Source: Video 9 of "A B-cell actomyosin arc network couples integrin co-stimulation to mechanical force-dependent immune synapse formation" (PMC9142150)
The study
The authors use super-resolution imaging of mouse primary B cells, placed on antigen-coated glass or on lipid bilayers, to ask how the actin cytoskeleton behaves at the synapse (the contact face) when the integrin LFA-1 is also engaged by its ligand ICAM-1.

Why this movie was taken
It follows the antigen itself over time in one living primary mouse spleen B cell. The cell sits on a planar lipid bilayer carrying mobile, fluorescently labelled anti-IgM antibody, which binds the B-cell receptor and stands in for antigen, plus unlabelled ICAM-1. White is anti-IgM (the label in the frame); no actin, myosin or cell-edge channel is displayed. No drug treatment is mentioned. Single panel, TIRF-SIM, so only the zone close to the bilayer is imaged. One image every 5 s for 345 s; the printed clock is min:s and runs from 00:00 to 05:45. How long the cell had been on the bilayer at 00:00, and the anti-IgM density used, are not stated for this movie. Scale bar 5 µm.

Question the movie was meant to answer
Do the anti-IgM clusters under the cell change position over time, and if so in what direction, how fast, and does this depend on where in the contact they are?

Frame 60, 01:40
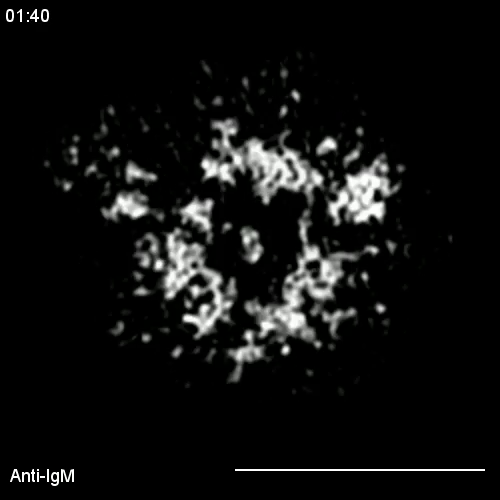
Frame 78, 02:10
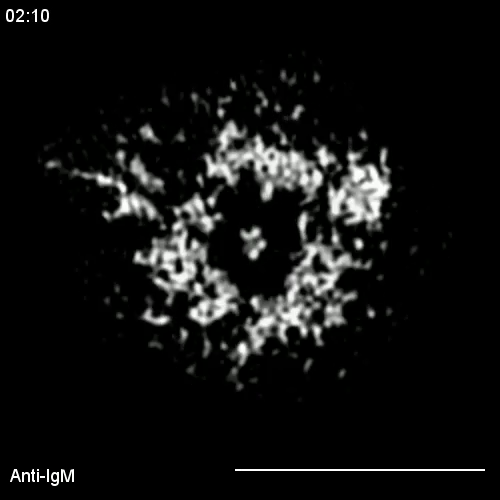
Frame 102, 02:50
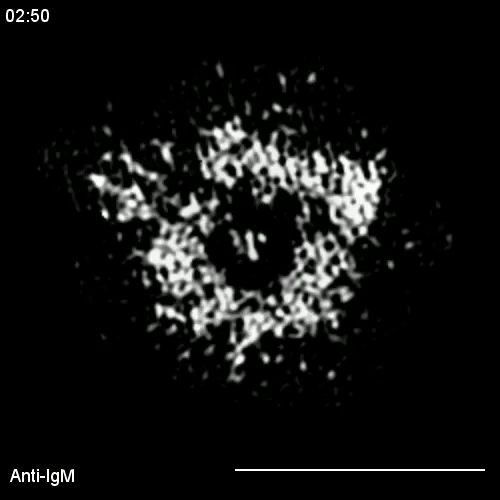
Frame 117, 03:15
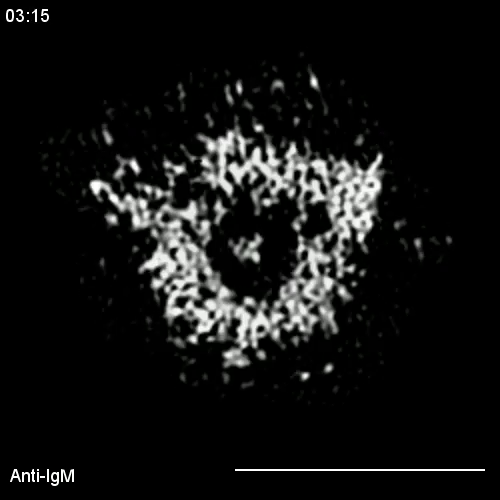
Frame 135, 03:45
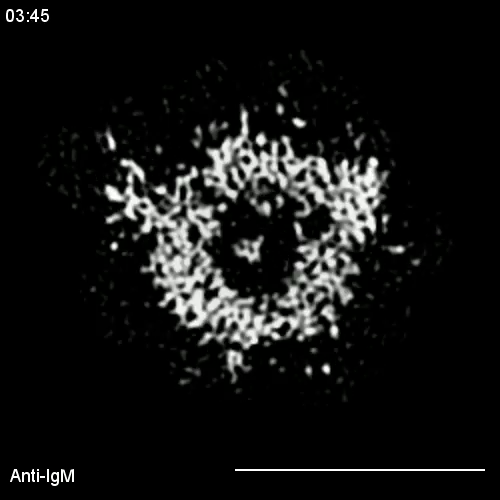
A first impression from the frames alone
Scattered antigen lines up in radial streaks before it collapses into the ring. Frames: small clusters at the upper-left margin line up by 02:10 into a strand about 1.5-2 µm long, whose outer end then draws in by about 0.9 µm. Streaks form again along the upper margin around 04:05 and have mostly shortened into the ring border by 04:55. Known: receptor clusters can couple to cortical actin flow. Inference: antigen may be threaded along radial actin bundles or membrane ridges, so delivery would have an alignment step and then a shortening step instead of a uniform sweep. The repeat at a second site makes chance alignment less likely. Actin and membrane are unseen.

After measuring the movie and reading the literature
Antigen specks sometimes form streaks while moving inward
At the edge of one B cell's contact, antigen specks briefly form short streaks while being carried towards the central ring, but much of the streaky look matches a directional bias in the image reconstruction, and nothing shows that lining up is a separate delivery step.

What the claim most needs could not be tested: there are no raw frames, no actin or membrane channel, and I ran no chance test for spots lining up. Radial alignment lost significance once all presumed illumination axes were excluded (p = 0.08, n = 24), and was absent in 0 of 2 other movies where it could be measured, that is, neither showed it.

What is seen, in one cell: at the upper left, from about 02:00 to 02:45, antigen spots form a chain leading to a bright clump. In this single event the outer end draws in 0.85 µm in 35 s, about 1.5 µm/min, inside the range the authors report for the outer zone. From 125 to 175 s signal along the strand was roughly kept while its outermost part emptied, so fading at the tip is unlikely then. Later loss is unexplained.

The description needs narrowing. Strand pieces could be isolated at 5 of 12 time points; they are 0.4-0.9 µm long and 18-34 degrees off the radius. Only when the clump is included does the object reach 1.5-1.8 µm and point within 1-2 degrees of the radius. By eye, clusters joined from the side, though one outlying spot travelled in along the strand.

The upper margin is not an independent repeat. The late power spectrum shows a strong bias corresponding to stripes near 76 degrees, shared by faint texture in most sectors. Of 16 streak-like object-frames there, 11 fit that direction and 8 fit the radius, and all 8 fit both (counted). Inward motion there is visible in kymographs, but a comparison path with no claimed streak shows it too.

Across the cell, 56 linked objects align with the radius above a shuffle (p = 0.0001), and 27 off the dominant stripe direction still do (p = 0.01). But 57% of all objects sit near a presumed illumination axis, against 40% expected. The objects come mostly from one upper-left sector.

The simplest account is ordinary inward transport, with reconstruction bias sharpening the impression of lines. Against it, my automatic tracks were much slower than the published speeds, probably because identities swapped, so I use only their direction: 76% of 106 and 86% of 29 outer tracks moved inward. A separate alignment step has little support by eye and was not quantified.

The paper already plots inward tracks from this movie (Fig 4B) and shows radial linear actin on glass (Fig 2). B-cell antigen moving in with peripheral actin is known, as are T-cell condensates crossing radial then concentric actin. Left over is a short-lived streak shape in one cell, cause untested.

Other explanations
1. Radial actin bundles or spikes guide antigen (about 15%). Needs an actin channel (not available) and must survive removal of all SIM axes (it did not: p = 0.08, n = 24). FOR: the paper shows linear filaments running in from edge spikes, on glass; p = 0.01 after removing only the dominant stripe direction; the strand plus clump is radial to 1-2 deg. AGAINST: the isolated strand pieces are 18-34 deg off radial; sideways assembly by eye; 0 of 2 other movies.
2. Mainly SIM reconstruction anisotropy (about 25%; likely most of the streak shape at the upper margin). FOR: 11 of 16 upper-margin object-frames on the stripe direction; 57% of 56 objects near a presumed axis against 40% expected; common texture direction. AGAINST: spots and outer ends move over many time points, and the upper-left strand is not on the dominant axis, though it is near a weaker presumed one (16 deg). Raw frames would decide; unavailable.
3. Retraction of a membrane lobe or spike carrying antigen: overlaps with 1 and is untestable here.
4. Tip dimming without inward flux: disfavoured for the upper-left strand only, 125-175 s; not tested at the upper margin.
5. Drift or bleaching: disfavoured. Total signal rises from 2.4 to 4.9 million, and sampled frame-to-frame shifts are at most about 3 px with no steady direction.

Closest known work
Nearest: PMC9142150 (source; opened at passages): inward cluster tracks from this same movie, and radial linear actin. What is left over is only the short-lived streak shape of outer antigen, in 1 cell.
PMC6591008 (opened at passages): B-cell antigen clusters form in actin-rich protrusions and move in with them, especially on retraction; linear filaments run perpendicular to the edge. Differs: A20 cells on antigen-presenting cells; no aligned streaks in the passages read.
PMC6624021 (opened at passages): T-cell LAT condensates cross radially oriented then concentric actin, and elongate along filaments when reconstituted. Differs: LAT, Jurkat cells, reconstitution.
PMC12936205 (opened at passages): microcluster direction follows local actin flow in T cells; concerns outward motion.
PMC4648340 SIMcheck (abstract only): toolbox for identifying common problems in 3D-SIM data.

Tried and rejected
Automatic tracking gave medians of 0.1-0.4 µm/min with visible identity swaps, so it was kept for direction only. The first orientation test counted one object in successive frames and was redone on linked objects; the tests in videos 12 and 13 were not linked this way. An alignment-then-shortening sequence was looked for by eye in kymographs; inward tracks occur before, during and after streaks. That was not quantified. SIM axes were inferred from the power spectrum; only the dominant one is strong and 60 deg spacing is assumed. The ring centre was estimated.

